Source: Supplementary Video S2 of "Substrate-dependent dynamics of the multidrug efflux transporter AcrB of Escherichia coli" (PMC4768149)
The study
The authors tag the inner membrane transporter AcrB with GFP and use TIRF microscopy of living E. coli to study how it assembles with its partners, the membrane fusion protein AcrA and the outer membrane channel TolC.

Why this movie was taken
It is part of the basic description of AcrB-GFP in the membrane, with and without TolC. This file shows strain YKN17, in which AcrB-GFP is made from the chromosomal acrB gene and tolC is deleted; a companion movie shows the tolC+ parent. Single greyscale panel; bright signal is GFP, and the fluorescent foci are formed by AcrB-GFP. Cells are on a poly-L-lysine-coated coverslip in buffer, and TIRF lights only the part of the cell near the glass. Acquired at 30 frames per second (33 ms exposure); 200 frames, about 6.6 s if every frame is one acquisition. No clock is printed. Scale bar 1 µm.

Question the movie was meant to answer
How do AcrB-GFP foci behave over time in cells without TolC?

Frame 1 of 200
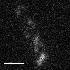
AcrB is the inner-membrane motor of E. coli's main multidrug pump. Other work shows that it forms a trimer whose subunits cycle in turn, using proton influx to capture drugs from the periplasm and outer leaflet of the inner membrane. AcrA, lipid-anchored in the same membrane, bridges AcrB to TolC, the outer-membrane channel, so a complete pump spans both membranes and passes through the peptidoglycan layer. Outer-membrane proteins generally move very little, so docking to TolC could hold AcrB in place, whereas AcrB without TolC should be free to drift in the fluid inner membrane, unless AcrA or the wall restrains it. This strain tests that: chromosomal AcrB-GFP reports the transporter at roughly native levels, tolC is gone, and no complete AcrAB-TolC pump can form.

At the start, AcrB-GFP is unevenly spread through the glass-facing membrane, in weak patches strung over about 3 µm, probably along one rod-shaped cell, whose outline is not visible. The strongest patch, near one end, is elongated to about half a micrometre, too long for one stationary complex; it probably holds several trimers, or some that moved during the exposure. Clustering therefore seems not to require TolC, but one noisy frame cannot show mobility.

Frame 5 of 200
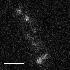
Without TolC, AcrB probably moves in the inner membrane, but 0.13 s is too short to say how fast. One focus in the half of the cell away from the strongest patch appears in small successive steps nearer the far end, about 0.2 µm in total. Its neighbour nearest that end barely moves, so the whole cell is not sliding. In the companion movie of tolC+ cells, foci that stay in place still seem to jump by up to 0.25 µm between single frames, because each frame holds so few photons. Several steps in the same direction are more convincing than one jump, but they cannot give a diffusion coefficient or separate random from directed motion.

The strongest patch stays near its end of the cell, with its dense part now nearer that end and a thin arm to the side. That fits two or more overlapping groups of AcrB better than one compact cluster. Between the ends, a focus recognisable for the first three frames fades; its trimers probably spread or moved around the cell's curve out of the TIRF field, though GFP blinking or bleaching could contribute.

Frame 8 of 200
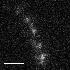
Without TolC, AcrB-GFP concentrates at new places over this 0.1 s, while the focus that had been stepping toward the far end stops advancing and stays within roughly 0.1 µm. The end of that run favours a random walk, or noise in the single-frame positions, over directed transport.

Meanwhile AcrB-GFP gathers near mid-cell, where a barely visible spot becomes a distinct focus, and a second focus sharpens from diffuse signal next to the strongest patch. That patch loses its thin arm, and its densest part shifts about 0.2 µm, so the balance between its overlapping groups probably changes while the patch itself persists. The far-end focus weakens.

Trimers may be diffusing into these spots or entering the TIRF field. With so few photons per frame, noise and blinking can also make a fixed focus flicker or lose its core, and no single trimer can be traced from one focus to another.

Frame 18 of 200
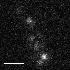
AcrB-GFP mostly holds its places over this third of a second, so its drift in the membrane is slow. The focus that had stepped toward the far end returns about 0.1 µm toward mid-cell, which strengthens the random-walk reading, then stays within about 0.05 µm for roughly 0.27 s, apart from one very dim frame. Such small displacements suggest a diffusion coefficient of about 0.01 µm²/s or less, at or below the slow end of the 0.01–0.1 µm²/s reported for proteins of bacterial inner membranes (PMC3485324). Size, AcrA, the wall or crowding among trimers could all slow AcrB without TolC.

Elsewhere, the mid-cell focus fades over about 0.2 s. The focus beside the strongest patch persists, and a fainter one forms about 0.4 µm from it on the side toward the far half. The strongest patch resolves into a compact, brighter focus and a weaker one roughly 0.3 µm beside it, mainly across the cell. Separate groups of AcrB fit this better than one rigid assembly, though the brightening could mean trimers gathering, slowing, or lying closer to the glass.

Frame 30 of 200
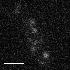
AcrB in the far half drifts slowly and gains a neighbour. The focus there wanders by no more than about 0.15 µm over 0.4 s, first trailing a weak arm. In the last 0.1 s a second focus stands about 0.4 µm from it toward mid-cell, while the first keeps most of its brightness. The arm suggests that some trimers may have left the first focus, but a newcomer entering the TIRF field fits as well.

The strongest patch keeps its place, with its weaker companion still beside it. It dims in the last frame, but so does the whole cell, by about a quarter, so this is not evidence that AcrB left the patch. Between the ends, two faint foci hold their positions for about 0.2 s and then blur into one another. Trimers there probably spread a few tenths of a micrometre at most, although blinking or small changes in depth could also even out the signal.

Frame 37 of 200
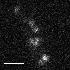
AcrB-GFP keeps its arrangement for this quarter of a second, so without TolC the groups last longer than single frames suggest. The strongest patch recovers its brightness over about 0.1 s and shifts only about 0.15 µm toward its cell end. Its dimming at the last note was therefore neither bleaching nor departure.

The pair in the far half persists, with its members about 0.4 µm apart and each within about 0.1 µm of its earlier place. One or other member nearly vanishes in single frames, but foci that stay put in tolC+ cells flicker just as much.

Near mid-cell, AcrB-GFP that had blurred draws together into one patch. It is brightest in the last frame, when the whole cell brightens by about a third, so that final gain is not evidence of recruitment. Trimers slowing or gathering nearby would explain the tighter patch, as would blinking recovery.

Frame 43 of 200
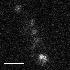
AcrB-GFP near mid-cell loosens into two weaker groups about 0.4 µm apart, one on each side of the cell's midline, over 0.2 s. Part of the apparent loss is shared by the whole cell, whose signal falls back after one bright frame. The separation is nonetheless seen across several frames, and slow drift of adjacent groups could produce it. No focus visibly crosses to another patch.

The strongest patch stays concentrated and its centre moves only about 0.1 µm. The far-half pair also persists, a little over 0.4 µm apart, and the far-end focus stays within about 0.1 µm of its place. AcrB without TolC thus drifts by about a tenth of a micrometre in this time, as expected for diffusion near 0.01 µm²/s. No special anchoring is needed to explain groups that last a fraction of a second.

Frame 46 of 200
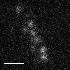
AcrB-GFP appears at a new place beside the strongest patch. Over about 0.1 s a bright focus rises from almost nothing some 0.35 to 0.4 µm from the patch toward mid-cell, in place and without a visible approach. The patch itself keeps most of its brightness, so arrival of other AcrB fits better than division of the patch. Crossing that gap in 0.1 s would require roughly 0.3 µm²/s, far faster than the slow drift of the other foci. Trimers entering the TIRF field from around the cell's curve, or GFP recovering from a dark state, are likelier, although a fast-moving minority of trimers cannot be excluded.

The rest of the cell brightens by about a quarter, and AcrB now forms a string of weak foci between the ends. The far-half pair keeps its spacing and the far-end focus its place. Without TolC, sudden local gains like this thus occur alongside slow drift.

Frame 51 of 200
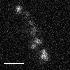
AcrB-GFP at the far end brightens about two-and-a-half-fold within two frames, by far the most abrupt event of this interval. The focus stays within about 0.1 µm of its earlier position, and the rest of the cell changes much less, so illumination cannot explain it. Diffusion near 0.01 µm²/s would gather trimers from only about 0.05 µm in that time. GFP recovering from a dark state, or AcrB coming around the curved cell end into the TIRF field, would act fast enough.

At the strongest patch, the new focus and the old one blend into a single patch about 0.6 µm long, which persists. The two groups lay under 0.4 µm apart, so slight movement or spread is enough to join them.

Between that patch and mid-cell, the two groups of AcrB already there brighten in place, about 0.3 µm apart, so local gathering, slowing or a change in depth fits better than arrival from the patch. The far-half pair dims a little.

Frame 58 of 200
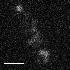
AcrB-GFP between the strongest patch and mid-cell loses its two distinct foci, which blur within about 0.1 s into a weaker, diffuse patch about half a micrometre wide. At about 0.01 µm²/s a trimer would typically move only 0.06 µm in that time, too little to fill the 0.3 µm gap unless the groups already overlapped or some trimers move faster. A drop in brightness, blinking or a change in depth could hide the gap as well.

The far-end focus keeps its new brightness and stays compact within about 0.06 µm for 0.23 s. Slow diffusion would typically carry it about 0.1 µm, so this needs no firm anchor, and foreshortening at the curved pole could hide some movement.

The strongest patch keeps its centre within about 0.1 µm, then spreads across the cell and begins to dim in the last frame. Without TolC, AcrB groups thus hold for tenths of a second but can lose definition quickly.

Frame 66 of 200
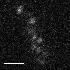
AcrB-GFP disappears from the domain that had held most of it. Within about 0.13 s the strongest patch falls to about a fifth of its brightness, and it does not recover over the next 0.13 s. At about 0.01 µm²/s trimers would spread less than 0.1 µm in that time, so slow diffusion alone is too slow. AcrB leaving the TIRF field, or blinking or bleaching of several GFPs, fits better, although some trimers could be moving faster.

Meanwhile weak foci line the membrane from mid-cell toward the old patch, the clearest at mid-cell and about 0.7 µm from it. Some of this AcrB may have come from the patch, because the total signal of the cell falls only slightly, but none is tracked making the trip.

AcrB at the far end stays bright within roughly 0.1 µm, so a general loss of signal cannot explain the change. A far-half focus remains and brightens near its earlier spot. Without TolC, some groups thus vanish while others stay.

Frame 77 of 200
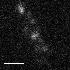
AcrB-GFP keeps a steady focus at mid-cell while the old stronghold near the cell end stays dissolved. The mid-cell focus remains within about 0.1 µm throughout this 0.37 s, flickering from frame to frame, and ends among the brightest in the cell. Without TolC, AcrB can thus linger, but slow diffusion at about 0.01 µm²/s would typically carry it only 0.12 µm, so the focus need not be tethered.

Toward the old stronghold, a weak focus fades over about 0.2 s. Another appears close to the cell end, about 0.35 µm beyond the former patch, holds its place for some 0.15 s and fades. A third then forms about 0.65 µm from it toward mid-cell. That distance is too great for slow diffusion, so these are probably different trimers entering and leaving the TIRF field, or blinking.

The far-half focus wanders within about 0.15 µm. The far-end focus dims for a few frames and recovers in place, which bleaching alone cannot explain.

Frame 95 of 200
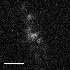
AcrB-GFP at the far end loses about two thirds of its brightness within 0.1 s, after more than a second of steady high signal, while mid-cell becomes the brightest part of the membrane. The loss happens in place and is far too quick for slow diffusion. It mirrors the sudden gain seen there earlier, so GFP switching dark or bleaching, or AcrB slipping around the curved end out of the TIRF field, is likely. The remaining signal is broad and weak.

At mid-cell, AcrB stays within about 0.1 µm, and a second group appears about 0.4 µm to its side. By about 0.4 s the two nearly join and the mid-cell focus is at its brightest; by the end they are distinct again, about 0.3 µm apart. Neighbouring groups drifting and overlapping fit this better than one focus expanding and contracting.

The far-half focus drifts about 0.25 µm toward the far end over 0.6 s, in line with slow diffusion. Weak foci between mid-cell and the old stronghold fade.

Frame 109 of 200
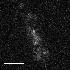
AcrB-GFP repopulates the membrane near its old stronghold. Signal there first appears as two weak foci on the side toward mid-cell, then builds closer to the cell end over about 0.3 s and finishes as two groups about 0.3 µm apart. This growth is gradual, unlike the sudden gains and losses elsewhere, so trimers drifting in from nearer membrane or around the cell's curve could supply it, with or without GFP recovering from blinking. Mid-cell lies about 0.8 µm away, too far for slow diffusion to carry a whole group in under half a second.

Mid-cell AcrB dims for a few frames, returns in place, and gains a second focus about 0.4 µm away toward the stronghold. By the end these groups line up into a band about 0.7 µm long. The far-half focus stays within roughly 0.13 µm, then fades. Without TolC, AcrB groups thus drift slowly, while their brightness and membership change around them.

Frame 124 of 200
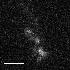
Without TolC, AcrB-GFP sorts into three loose groups, in and beside mid-cell and near the old stronghold, each holding its place for about half a second while its arrangement changes. The stretched mid-cell signal becomes a compact patch within about 0.1 s, weakens around 0.27 s, then gathers again. Its centre stays within roughly 0.15 µm for 0.4 s, about what slow diffusion at 0.01 µm²/s would give, so no tether is needed to explain it. A weaker group toward the far half persists about 0.5 µm away.

Near the old stronghold, the faint pair merges into a broad patch that ends as the brightest focus. AcrB in the far half and at the far end stays faint and spread, perhaps through bleaching or loss from the TIRF field. Several trimers sharing each group could also steady its centre, so weak local restraint remains possible but is not shown.

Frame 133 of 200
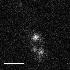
AcrB-GFP at mid-cell becomes the brightest focus and hardly moves. It shifts nearly 0.2 µm as it brightens over the first 0.1 s, then stays within about 0.07 µm for the last 0.2 s, against roughly 0.09 µm expected from slow diffusion. It dims around the middle of the interval, but the whole cell loses about a quarter of its signal for two frames and regains it, so this is a change in depth or illumination, or noise, rather than dispersal of the focus.

The neighbouring group toward the far half keeps its place while it weakens over about 0.2 s. Loss from the TIRF field, blinking or bleaching is likelier than merging with mid-cell, about 0.5 µm away. Near the old stronghold, AcrB tightens into a compact focus and a weaker one appears about 0.3 µm beside it, lasting at least 0.13 s. Without TolC, AcrB groups thus stay recognisable while the brightness of each changes.

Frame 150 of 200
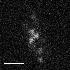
AcrB-GFP joins the mid-cell focus from a second site while that focus stays where it was. The mid-cell focus keeps its position within about 0.1 µm for the whole half second, when slow diffusion at 0.01 µm²/s would typically carry it about 0.15 µm. In the last 0.15 s a new focus rises roughly 0.3 µm to its side and soon equals it in brightness. Meanwhile the weaker group toward the far half drifts almost 0.2 µm toward mid-cell. Together the three make the zigzag about 0.7 µm long, so it is a meeting of neighbouring groups rather than a lingering focus that spreads.

Before this, most of the cell dims by about a fifth for 0.2 s and then recovers, which fits a change in depth or illumination rather than bleaching. Near the old stronghold, the weaker of the two groups fades, while the other stays within about 0.1 µm. A faint focus ends about 0.45 µm nearer the cell end. The new focus may contain trimers that drifted in, left a dark state or moved into the TIRF field.

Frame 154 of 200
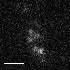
Without TolC, AcrB-GFP around mid-cell stays sorted into three groups a few tenths of a micrometre apart, while AcrB concentrates near the old stronghold. The three groups keep their positions within about 0.1 µm over this 0.13 s. The side group that had just appeared loses about a third of its brightness, and the others change less, so the zigzag dims slightly without dispersing.

The group near the old stronghold gains more than half again in brightness and becomes the brightest focus, with a weaker one about 0.25 µm beside it. Its centre stays within roughly 0.1 µm, so it brightens in place. Mid-cell lies about 0.8 µm away, and slow diffusion at 0.01 µm²/s would typically cover only 0.07 µm, so a transfer from there is unlikely. Nearby trimers gathering, changes in depth, or recovery from blinking fit better. The focus nearer that cell end weakens and may have contributed, but none of its trimers is seen crossing.

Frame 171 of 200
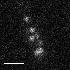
Without TolC, AcrB-GFP around mid-cell keeps the same three groups for more than half a second. They lie roughly 0.25 to 0.35 µm apart and each stays within about 0.1 µm of its place, although in single frames they seem to fade or link. Slow diffusion at 0.01 µm²/s would typically carry each about 0.15 µm, so they move little but need not be anchored. The group nearest the far half roughly doubles in brightness within about three frames and stays bright. This sudden gain in place suggests GFP leaving a dark state, or AcrB entering the TIRF field, more than slow gathering.

The group near the old stronghold stays put and widens across the cell to about 0.45 µm. A faint group persists between it and mid-cell for the last 0.27 s. A far-half focus builds up over about 0.4 s, while the focus nearest the stronghold's end of the cell fades and one at the far end shows only briefly. Gains this late argue against bleaching dominating.

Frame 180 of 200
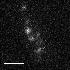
AcrB-GFP shifts within its mid-cell cluster while the three groups stay recognisable. Two of them remain within about 0.1 µm, and around 0.1 to 0.15 s they partly overlap in the signal. The third, nearest the far half, drifts about 0.2 µm to one side across the cell and stays among the brightest foci. Slow diffusion at 0.01 µm²/s would typically cover about 0.1 µm in 0.3 s, so this is a longer than average move but well within a random walk, and it is one of the clearer displacements of a single group.

The group near the old stronghold keeps its place while alternating between compact and stretched, then drops by nearly half within about 0.1 s with its centre hardly moved. Blinking, bleaching or a change in depth explains that better than outward diffusion. The far-half focus stays faintly visible, and AcrB builds up at the far end, probably from nearby membrane outside the TIRF field or by GFP recovery.

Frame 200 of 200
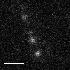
AcrB-GFP drops out of the half of the cell that had held most of it. Within about 0.1 s the signal of the whole cell falls to roughly 60–65% of its level over the preceding second, and it recovers little. The mid-cell focus that had persisted for about 1.7 s disappears for good, and the group near the old stronghold loses much of its brightness. The foci in the far half and at the far end keep theirs, so dimmer illumination cannot explain the loss. Bleaching of several GFPs, or this part of the membrane moving away from the glass, would fit.

The AcrB that remains is easy to follow. Two groups stand about 0.45 µm apart beside mid-cell, close to two of the earlier three, and each stays within about 0.1 µm for the last 0.43 s. The group near the old stronghold settles about 0.2 µm from where it started and brightens at the end. The far-half focus stays within about 0.2 µm.

Over the movie, foci drifted slowly, with visible tracks giving about 0.003–0.01 µm²/s. They were mobile but not fast. TolC is therefore not required for foci; whether it anchors them rests on the tolC+ comparison.

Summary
AcrB is the proton-driven inner-membrane part of a drug pump that, in other work, spans both membranes only with AcrA and TolC. Here TolC is absent, so AcrB-GFP shows the transporter without its outer-membrane partner.

AcrB formed foci along about 3 µm of membrane, in one rod-shaped cell that did not itself move. Most foci lasted from a few tenths of a second to more than a second and drifted slowly, typically 0.15–0.2 µm in 1 s. The strongest patch, near one end, gained a neighbour at about 1.5 s and vanished within about 0.13 s at about 2 s. AcrB reappeared near that site by 3.6 s, eventually about 0.3 µm nearer mid-cell. The far-end focus brightened abruptly at about 1.7 s and dimmed abruptly at about 2.6 s. A mid-cell focus held from about 4.2 to 6 s and was joined by neighbours at about 5 s. At about 6 s much of the signal near it was lost, leaving fewer foci. Apparent splitting and rejoining from frame to frame is mostly photon noise: foci that stay put in tolC+ cells look the same in single frames.

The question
Without TolC, AcrB-GFP foci are not fixed. They wander slowly through the membrane, at roughly 0.003–0.01 µm²/s for those that could be followed, and some appear or disappear abruptly. Frames 77–95 show a far-half focus drifting about 0.25 µm toward the far end, and frames 171–180 a mid-cell group moving about 0.2 µm sideways. Frames 57–61 show the loss of the strongest patch, and frames 133–180 a mid-cell focus that hardly moves.

The movie answers the question for foci bright and slow enough to follow; faster trimers would appear only as diffuse signal. In the companion tolC+ movie, foci followed in the same way wander only about 0.06 µm in 1 s, and in ∆tolC cells given TolC from a plasmid about 0.05 µm. The pattern of foci in those cells also remains largely the same throughout, whereas here it is mostly replaced within 1–2 s. TolC therefore probably holds AcrB in place, although this compares one cell of each kind.

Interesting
1. AcrB without TolC drifts more slowly than several other inner-membrane proteins of E. coli: TetA moves at about 0.09 µm²/s and the chemoreceptor Tar at about 0.02 µm²/s (PMC3485324). AcrA, the wall or crowding might slow it, or faster trimers may escape notice. Confidence in the slow drift is moderate, in its cause low. Tracking sparsely labelled AcrB in tolC and acrA tolC mutants would test AcrA's role.

2. Some AcrB foci gain or lose most of their brightness within about 0.1 s without moving. GFP blinking or bleaching, or trimers crossing the edge of the TIRF field, could cause this. Confidence is moderate that diffusion of the visible, slow foci is too slow. Repeating the imaging in fixed cells, and at different laser powers, would separate these causes.

3. Broad patches often resolve into foci 0.3–0.4 µm apart, so several AcrB groups can lie side by side. Confidence is moderate that the patches hold more than one group, low that the groups interact. Bleaching-step counts and two-colour AcrB tracking would test this.

